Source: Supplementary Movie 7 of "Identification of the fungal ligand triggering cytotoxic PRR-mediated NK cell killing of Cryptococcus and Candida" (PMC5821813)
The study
The authors use YT cells, a human NK cell line that kills the fungi Cryptococcus and Candida. They ask whether β-1,3-glucan, a fungal cell wall polysaccharide, is recognised by the NK cell receptor NKp30, and what it does to the cells. Methods include binding assays, atomic force microscopy, killing assays and live imaging with polystyrene beads in place of fungi.

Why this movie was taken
It is the receptor loss-of-function test in the live imaging series. NKp30 was knocked down in the YT cells with siRNA, and the cells were mixed with polystyrene beads conjugated with β-1,3-glucan. Red is Lysotracker Red, labelling the granules; the grey image is presumably transmitted light (not stated for this movie). Single panel; no printed clock or scale bar. Total time is stated as 84 min over 281 frames (about 18 s per frame), but the other stated timings (5 s interval, 20 frames/s, 1 s of video = 7 min 30 s) do not agree with this or with each other.

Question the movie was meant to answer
In cells with reduced NKp30, how are the labelled granules arranged over time, relative to one another and to any bead the cell touches?

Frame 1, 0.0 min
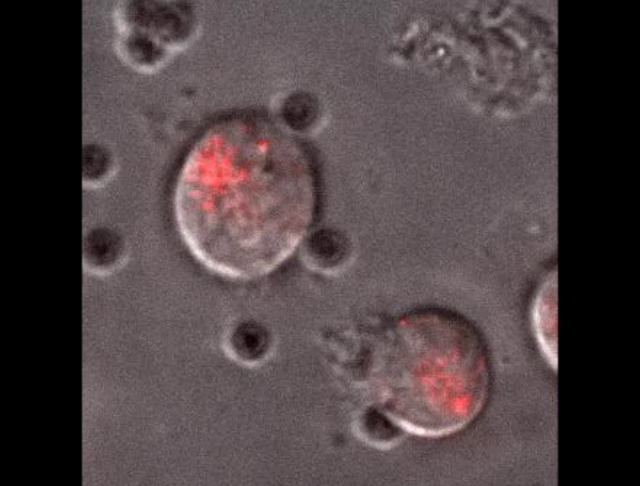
These are YT cells, a human NK line, mixed with β-1,3-glucan-coated beads that present a single fungal wall polysaccharide without a living fungus. NK cells carry perforin and granzymes in acidic lytic granules, which Lysotracker accumulates in, though it also marks other acidic lysosomes and endosomes. In NK cells generally, signalling from an engaged activating receptor draws granules along microtubules to the microtubule-organising centre (convergence), which then turns toward the target (polarisation) before secretion. Knocking down NKp30, the proposed glucan receptor, tests whether these steps need it; siRNA usually leaves some receptor, and the amount in each cell is unknown here.

At the start, the large rounded cell has two beads at its margin, yet its granules form a loose, one-sided cluster facing neither, with a few outliers, one toward one of the beads. The smaller cell extends a ruffled, irregular protrusion, probably actin-driven or possibly blebbing, with a bead at its base. Most of its granules lie in the rounded body, the brightest group on the side away from the protrusion. So granules are partly grouped but not polarised to beads. Adjacency does not prove adhesion, and earlier contact time is unknown. The unlabelled granular mass nearby is probably a dead cell or its remnants.

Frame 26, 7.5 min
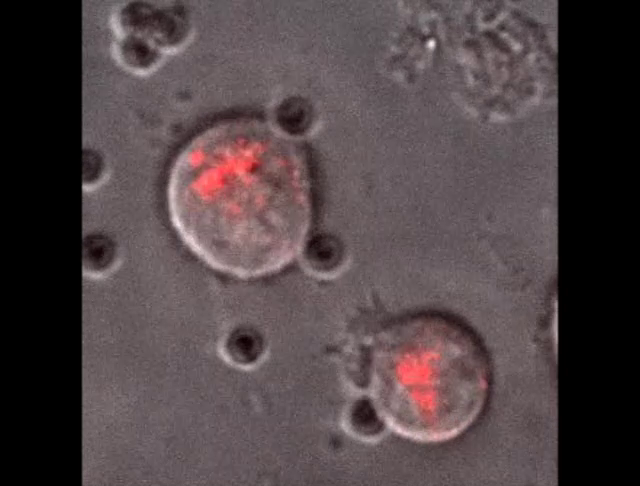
The smaller cell is repositioning its granules. Scattered at first on the side away from the protrusion, they draw into a denser group within about 4 min, then shift through the cell centre to the protrusion-facing half, leaving a few peripheral stragglers. Dynein probably gathers them around the microtubule-organising centre, which then moves with them, but rotation of the cell body or nucleus could give the same shift, and refocusing could add to the apparent brightening.

The cluster is now nearer both the ruffling protrusion and the bead at its base, so the cue could be either. It remains elongated and is not pressed against the bead, so this is partial convergence without clear polarisation. Residual NKp30, another receptor or ordinary motility could drive it.

The larger cell's two beads stay at its margin while its granules regroup mostly within the same region. Some spread toward the side between the beads, but the main cluster docks at neither, so prolonged apposition alone has not polarised it.

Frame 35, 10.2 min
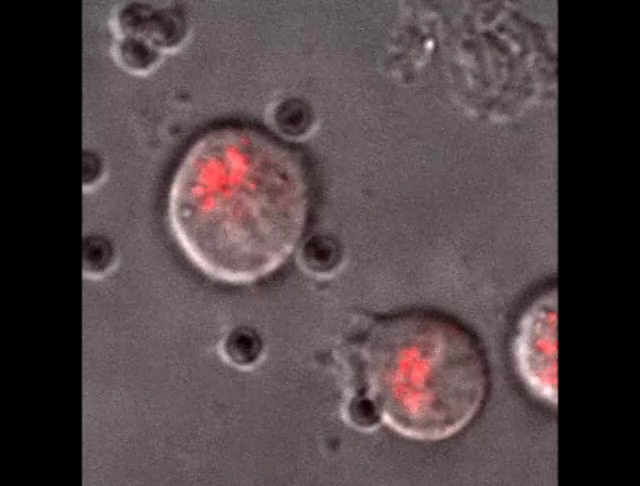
The two cells keep gathering their granules without delivering them to a bead. In the larger cell, the granules that had spread toward the side between the beads are lost from view by about 9 min, and the rest form a more compact, lobed group that faces neither bead, lying about 65° round the cell from one and about 155° from the other. Dynein may have drawn the strays back, though they could also have left the focal plane. The cell margin has pulled in slightly beside both beads, which keep their spacing to a bead that touches no cell, so they probably rest on the dish and adhesion is probably weak.

The smaller cell's granules hold their new position in the protrusion-facing half. A few stray toward the protrusion around 8 to 9 min, but the elongated core stays put, perhaps lying against the nucleus, and its lower end edges only slightly toward the bead. Meanwhile the protrusion's spikes shorten and its ruffles shrink. The earlier shift has thus stalled short of the bead.

A third YT cell moves into view with granules in several patches and no visible bead.

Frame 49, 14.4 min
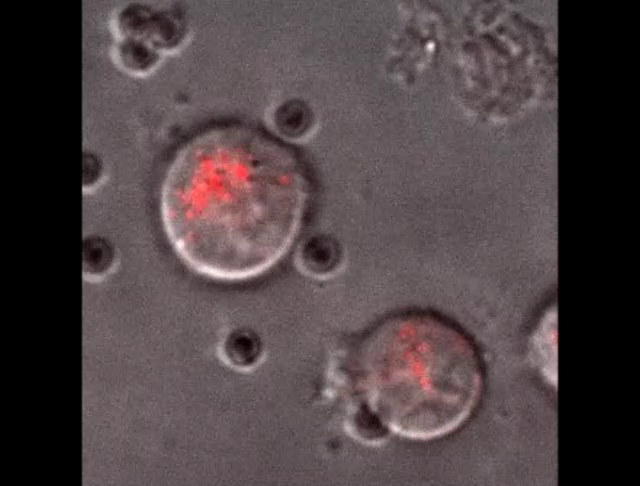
The smaller cell loses its partial convergence. Its compact cluster begins to loosen by about 11.7 min, and by 12.9 min it has split into separate granules and short rows. What remains is a thin, dim chain running through the cell centre, so the granules have fallen back from the protrusion-facing half instead of docking at the bead. They probably spread along microtubules, perhaps around the nucleus, as outward kinesin transport outweighs dynein. The larger cell's granules stay bright, which argues against general bleaching. Movement out of focus or loss of acidity could explain some of the dimming, and nothing here shows secretion.

The bead stays at the cell's edge and now slightly overlaps it, while the protrusion shrinks to a short, ruffled tuft. Contact therefore persists without holding the granules nearby.

The larger cell's cluster loosens modestly but still faces neither bead, lying roughly opposite one and about 70° round the cell from the other, apart from a granule reappearing toward the side between them. The cell edges slightly away while both beads stay put, consistent with weak adhesion.

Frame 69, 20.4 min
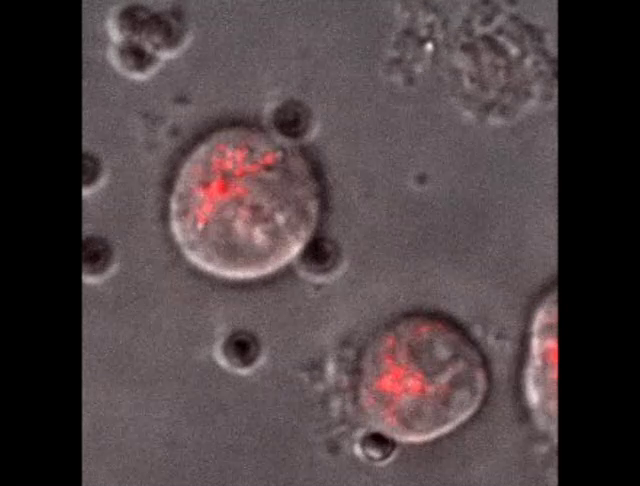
The smaller cell gathers its granules again, so its earlier dispersal was reversible. The dim chain gives way to brighter clumps by 16.5 min, and by 19.5 min most granules form a dense, branched cluster in the half facing the bead and protrusion. Dynein has probably regained the upper hand around the microtubule-organising centre, perhaps beside a nuclear fold, since clear furrows converge near the cluster. The recovered signal makes secretion or lasting loss of acidity a poor explanation for the dimming; refocusing may contribute.

A few granules now extend toward the bead, but the core remains apart from it. The bead shifts along the margin and changes focus at the end, so contact is probably loose. The protrusion breaks into faint fragments, while the opposite lower margin flattens, suggesting cortical remodelling.

The larger cell shifts back against both beads. Its granules form an arm toward one bead by 20.4 min, but most remain away, so renewed apposition has not produced clear polarisation.

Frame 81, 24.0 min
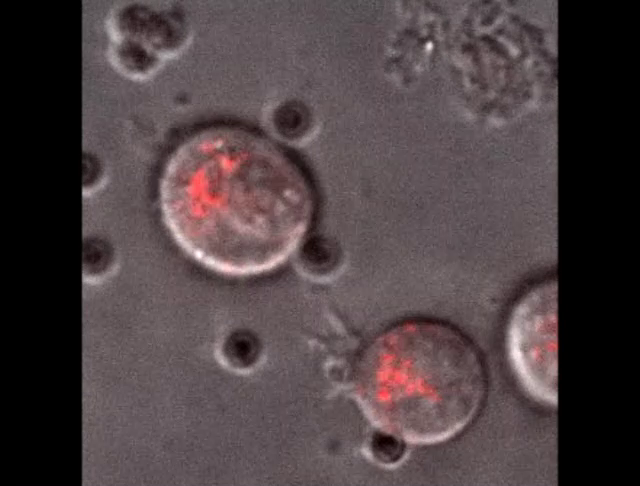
The larger cell withdraws its granule arm from the bead, so that extension was a brief excursion and not the start of polarisation. The arm breaks up within about 2 min, leaving a small group near the adjacent margin, while most granules compact into a cluster on the side away from both beads, probably by dynein transport toward the microtubule-organising centre. The cell presses closely against its other bead around 22 to 23 min without drawing the cluster there; a single faint spot beside it at 21.6 min does not persist. By 24 min the cell has edged away from the first bead.

The smaller cell rounds up and its furrows fade, though refocusing may contribute. Its protrusion regrows thin, branching spikes, probably through renewed actin assembly. The granules stay in the protrusion-facing half but loosen into separate clumps, with only faint signal reaching the bead, which has come back into focus against the cell. Convergence therefore remains partial, despite contact. The third cell moves further in, its granules scattered and no bead visible on it.

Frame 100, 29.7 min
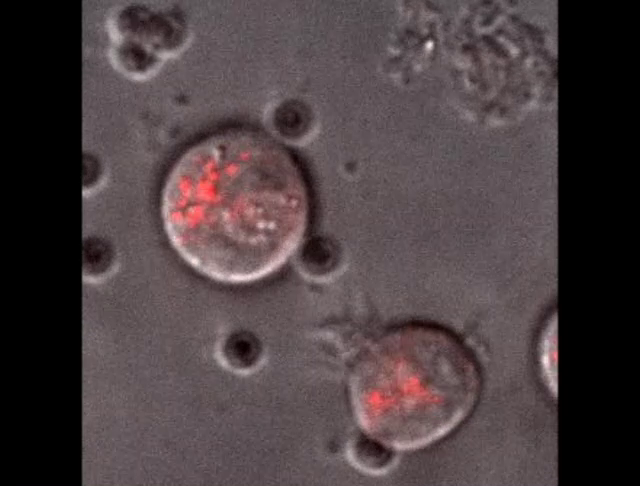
The smaller cell keeps its granules mobile and, late in this interval, shifts them toward the side with the bead. They tighten slightly by 25.8 min, string out along the protrusion-facing half by 27 min, then lose their upper part, leaving two clumps by 29.7 min, one nearer the bead-side margin. Dynein-driven gathering with movement of the microtubule-organising centre could explain this, but the cell also becomes angular and bulges beside the bead, so rotation or deformation may carry the granules. A gap remains, so this is not docking. The bead moves with the margin and becomes partly overlapped, suggesting it is tethered or pushed. The protrusion persists and small ruffles appear on the opposite shoulder, so cortical activity is not confined to the bead contact.

The larger cell briefly compacts its cluster by 25.8 min, then loosens it into separate clumps, still mostly away from both beads; faint signal spreads centrally among refractile vesicles of unknown identity. The third cell briefly extends a blurred ruffle, then largely leaves view.

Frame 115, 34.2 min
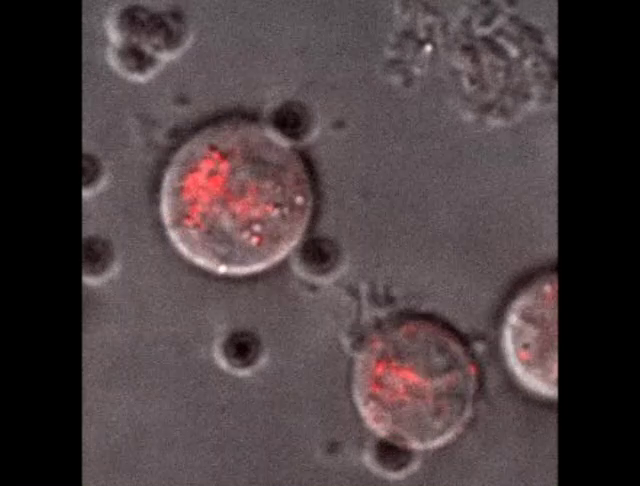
The smaller cell sends granules toward its bead, then loses most of that signal there, so the earlier bead-side shift did not mature into polarisation. From 31.2 to 33.6 min its granules spread into separate clumps, and a few reach the margin beside the bead. By 34.2 min only faint signal remains there, and the brightest granules form a short band in the protrusion-facing half. They probably ran out and back along microtubules, though some may have left focus, and nothing shows secretion. The band continues into a pale cleft, perhaps a nuclear fold, that may channel granules. The cell rounds up as its bead slides along the margin, suggesting mobile contact. Its protrusion reaches toward the larger cell's nearer bead around 33 min, then retracts into short spikes.

The larger cell keeps its main cluster away from both beads, but from 32.7 min a second group extends through the centre. It presses against one bead by 34.2 min without granules docking there. The third cell returns with scattered granules and no visible bead.

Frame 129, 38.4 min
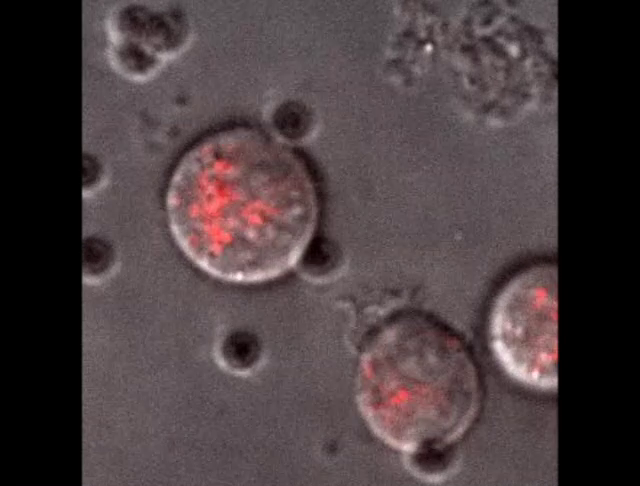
The smaller cell makes its tightest convergence in some time, but it does not last. Its band of granules condenses by 35.7 min into a dense, branched cluster near the cell centre, when the bead sits only at the cell's edge. The cell then elongates toward the bead, which has slid along the margin and now indents it, so contact is firmer, perhaps through cortical actin or adhesion. A few granules trail toward the bead at 36.9 min, but the cluster loosens instead of docking. By 38.4 min dimmer clumps remain, shifted into the bead-facing half and separated from the bead by a clear gap. A smooth, granule-free dome, probably the nucleus, fills the protrusion-facing half, so nuclear movement may have carried the granules across. Some dimming may be focus; secretion is not shown.

The larger cell's main cluster spreads into a long band, still away from both beads, and its central group fades, then returns. It separates from one bead while pressing the other, without granules following. Closer contact thus still fails to stabilise polarisation.

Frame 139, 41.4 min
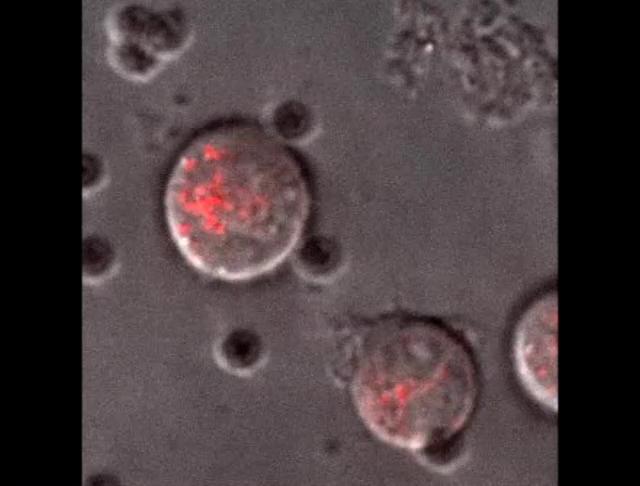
The smaller cell redistributes its granules along a track instead of sending them to its bead. They condense into a short row with side clumps by 39.0 min. From 39.9 min a thin arm grows from this group toward the flank facing the third cell, and by 41.4 min a nearly straight file crosses the cell. The file borders the smooth, probably nuclear, region, so microtubules in a nuclear fold or along the nuclear edge may guide it. Its far end leads away from the bead, which slides further along the margin while still indenting it. Firm contact therefore persists without docking.

The third cell moves away, and a faint strand spans the gap around 40.5 to 40.8 min. It is no longer clear at 41.4 min and may be a membrane tether or retraction fibre. The protrusion flattens around the opposite shoulder, with fine spikes.

The larger cell's granules spread, then partly regroup on the side away from both beads, as the central group weakens. The cell edges away from the bead it had been pressing, consistent with weak adhesion.

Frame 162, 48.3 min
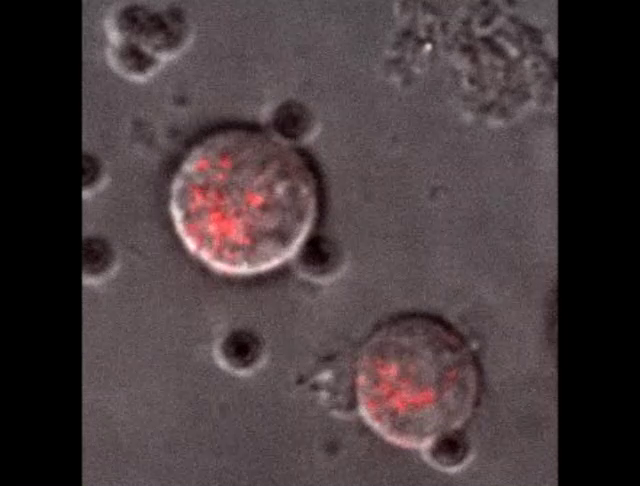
The smaller cell abandons its straight granule file without sending it to the bead, so that track was a transient route. By 43.8 min the granules are loose clumps on the side away from the file's far end. They then form short central rows and shrink to one bright clump in a dim field at 47.1 min, before a broader, brighter group returns in the protrusion-facing half. Alternating dynein and kinesin transport could explain this, although the quick dimming and recovery may partly reflect focus. The bead comes out of the indentation from about 45 min and sits at the margin, so the firmer contact was reversible. Meanwhile the protrusion re-extends spikes away from the bead, then thickens into a ruffled tuft, probably through actin assembly.

The larger cell gathers its granules into a dense cluster around 43.8 to 45 min, then loosens it into clumps, one central. The whole group swings some 25° further round the cell, completing about 75° since 9 min, away from its upper bead. A bright spot on the rim had moved the same way between 8 and 40 min, so the cell is probably rotating with its granules. It shifts back against both beads by 48.3 min, yet no granules dock. The third cell leaves view.

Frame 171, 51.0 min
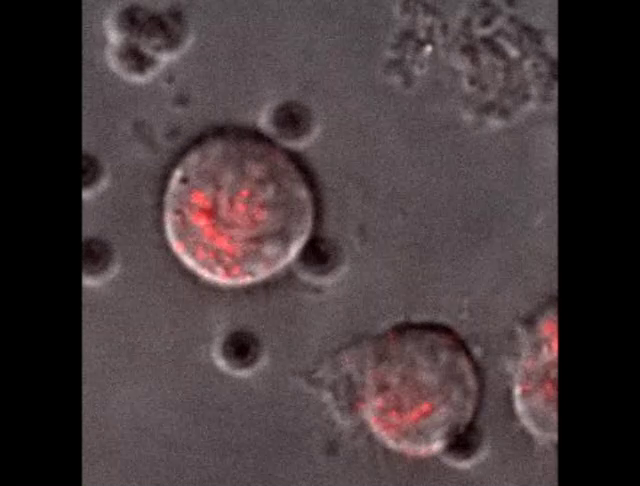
The smaller cell shifts its granules toward its bead-bearing end without docking them. Its broad group thins by 49.2 min, and from 50.1 min a short bright row and dimmer clumps remain lower in the protrusion-facing half. Microtubule transport, perhaps along a nuclear edge, could produce the row, but the whole cell is changing shape and may carry the granules with it. Its protrusion broadens from a narrow tuft into a wedge continuous with the cell body, probably through actin-driven spreading, and faint granule signal reaches its base by 51.0 min. The bead presses into the margin again from about 50 min, so firm contact recurs, yet a gap still separates it from the row.

The larger cell draws away from one bead while still touching the other. Its granules clear the upper region and resolve into a long band opposite the beads and a looser central group, so neither contact polarises them. The third cell returns with scattered granules, a ruffled edge and no visible bead.

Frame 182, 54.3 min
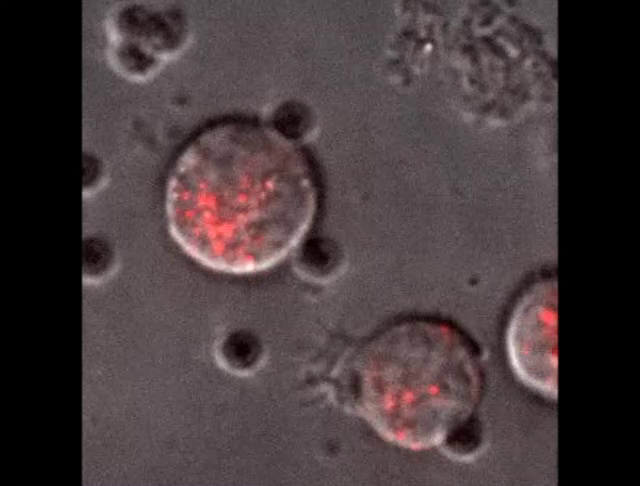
The smaller cell gathers its granules once more, then scatters them, and the bead again fails to hold them. The row and clumps merge by 52.2 min into a dense cluster, which shifts toward the protrusion side by 53.1 min, probably through dynein transport. It then breaks up quickly: by 54.3 min only a few separate bright granules remain, some in a short line and one near the lower margin. Another brightens at the margin facing the third cell, away from the bead. Outward kinesin transport could explain this spread, with focus accounting for some lost signal; secretion is not shown. The bead keeps indenting the margin, while the wedge-shaped protrusion collapses by 52.2 min and frays into branching spikes, so its spreading was brief.

The larger cell disperses its band and central group into many small granules, still densest away from both beads. It shifts against its upper bead by 54.3 min without granules docking there. The third cell loses its ruffles and rounds up by 52.2 min, showing that cortical activity can change without a visible bead.

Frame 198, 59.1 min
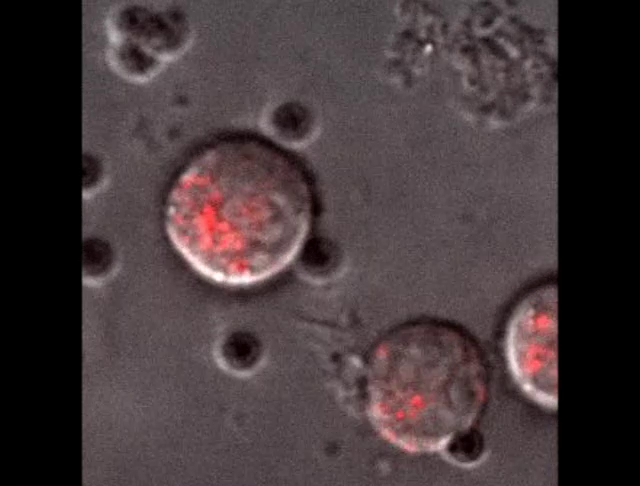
The smaller cell briefly reverses its latest dispersal, again without docking granules at its bead. Its scattered granules dwindle to a few dim spots by 55.8 min, then gather into a branched cluster in the lower protrusion-facing half by 56.7 to 57.6 min. Dynein probably drives this, helped by refocusing. The cluster stretches toward the lower margin at 58.2 min and separates into dimmer granules by 59.1 min, with a few along the margin facing the third cell. The bead stays against the cell throughout, so contact persists without anchoring the cluster. The protrusion, meanwhile, extends long, thin fibres toward the larger cell, either actin-based filopodia or retraction fibres.

The larger cell pulls away from its upper bead while pressing closer to the lower one. A granule arm reaching toward the side between the beads, clear at 55.2 to 55.8 min, fades to a weak central group, and the brightest granules form a band opposite both beads. Tighter contact again fails to redirect them. The third cell's granules gather into a few clumps with no visible bead, so clustering alone need not report glucan contact.

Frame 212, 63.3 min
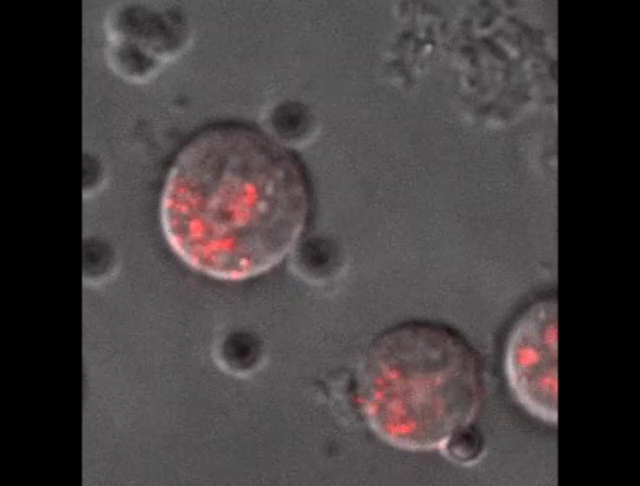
The smaller cell gathers its granules again, then sends them toward its protrusion instead of its bead. They line up in a short row by 60.6 min and broaden into a cluster by 61.8 min. The cluster then divides into an upper rod and a lower group, leaving clumps along the protrusion-facing side by 63.3 min, with one granule at the protrusion's base. Dynein probably gathers them and kinesin spreads them outward, but an abrupt change in overall image signal at 62.1 min makes brightness a poor guide here. The bead stays pressed to the margin with no cluster beside it, so sustained contact still does not set the direction. The long fibres toward the larger cell disappear by about 61 min, leaving a short tuft, consistent with retraction or detachment.

The larger cell splits its granules into a compact central group and clumps opposite both beads, while edging away from the lower bead. The third cell's granules remain in a few large clumps without a visible bead.

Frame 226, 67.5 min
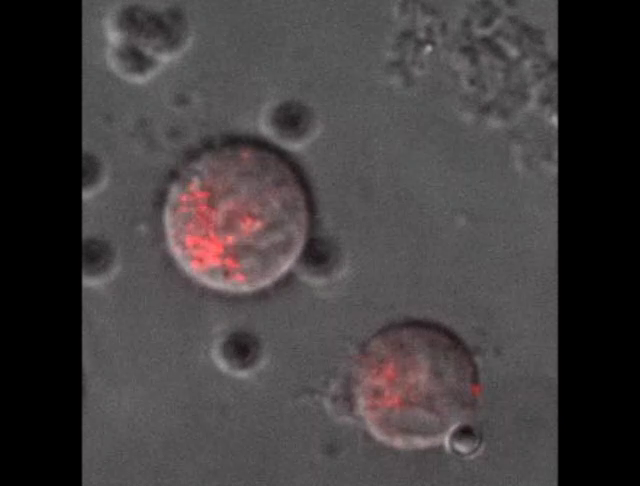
The smaller cell goes through another round of dispersal and regrouping, still without sending its main cluster to the bead. Its granules line up along the protrusion-facing side by 63.9 min, then dwindle to sparse spots at 64.8 min, one faintly near the bead but soon gone. Two clumps re-form there and broaden by 66.9 min, probably through dynein transport, before dimming at 67.5 min. As they dim, a bright spot appears abruptly at the opposite margin at 67.2 min, some distance from the bead. It could be a peripheral granule or labelled material just outside the membrane, so it is not evidence of secretion. The bead remains at the margin as the protrusion becomes a smoother lobe with a thin fibre, consistent with ongoing cortical remodelling.

The larger cell spreads its granules by 65.4 min, then packs them into a band away from both beads, leaving a small central group. It separates from its upper bead while pressing the lower one, so contact and granule position remain uncoupled. The third cell leaves view.

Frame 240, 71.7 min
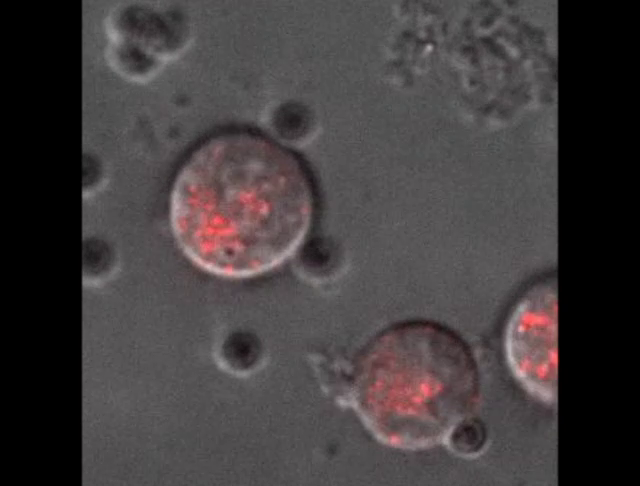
The smaller cell moves its granules inward from the protrusion-facing side, bringing them nearer its bead without docking. They separate into discrete spots by 68.1 min, a second group forms near the cell centre by 69.0 to 69.6 min, and by 71.7 min the marginal spots have thinned while the central group has become a broad, loose cluster. This gradual handover suggests dynein transport toward the microtubule-organising centre, though focus may contribute. The bead stays attached, and a granule at the lower margin is not beside it. The spot at the margin facing the third cell flickers in place until about 69.6 min, then creeps along the margin toward the bead, cutting its distance to the bead's centre from about 45 to 30 pixels by 71.1 min (bead radius near 18), before fading at 71.7 min. A peripheral granule carried along the cortex, by actin flow or cell rotation, would move this way; passing debris is less likely. Meanwhile the protrusion re-expands from a lobe into a branched, ruffled tuft.

The larger cell moves back against its upper bead while still close to the lower one. Its band loosens into a dimmer group away from both beads and a central group, with only isolated granules toward the side between them. The third cell returns with clumped granules and no visible bead.

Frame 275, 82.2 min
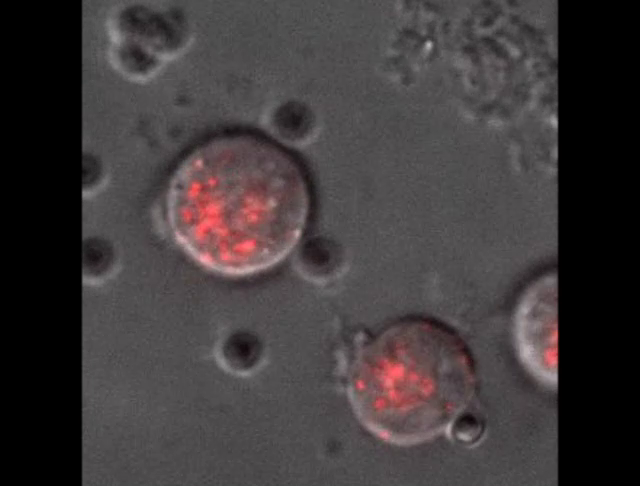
The smaller cell again sends granules toward its bead, then recalls them. First, a single faint spot, probably the one that had been creeping along the margin, lies at the bead's edge from 72.0 to 72.6 min, then is lost, which shows brief arrival of one granule but not secretion. The loose central group dims by 73.5 min, then extends a short arm toward the bead by 76.8 min, with a bright granule leading but still short of contact. By 78.6 min the arm has drawn back. The group moves into the protrusion-facing half by 80.4 min and condenses there by 82.2 min, leaving only a faint granule near the bead. Dynein transport with a wandering microtubule-organising centre could explain this, though cell rotation or refocusing may contribute. The bead stays attached, while the protrusion spreads into ruffles along the flank.

The larger cell keeps its main granule groups away from both beads, its band and central group loosening into one broad field; one isolated spot sits on the membrane beside the lower bead at about 79.5 to 80.1 min. The cell bulges on the side opposite the beads at 80.4 min, then shows a small, faint ruffle or bleb there.

Convergence thus recurs without stable polarisation, consistent with reduced NKp30 signalling, but this movie alone, without control cells, cannot prove that cause.

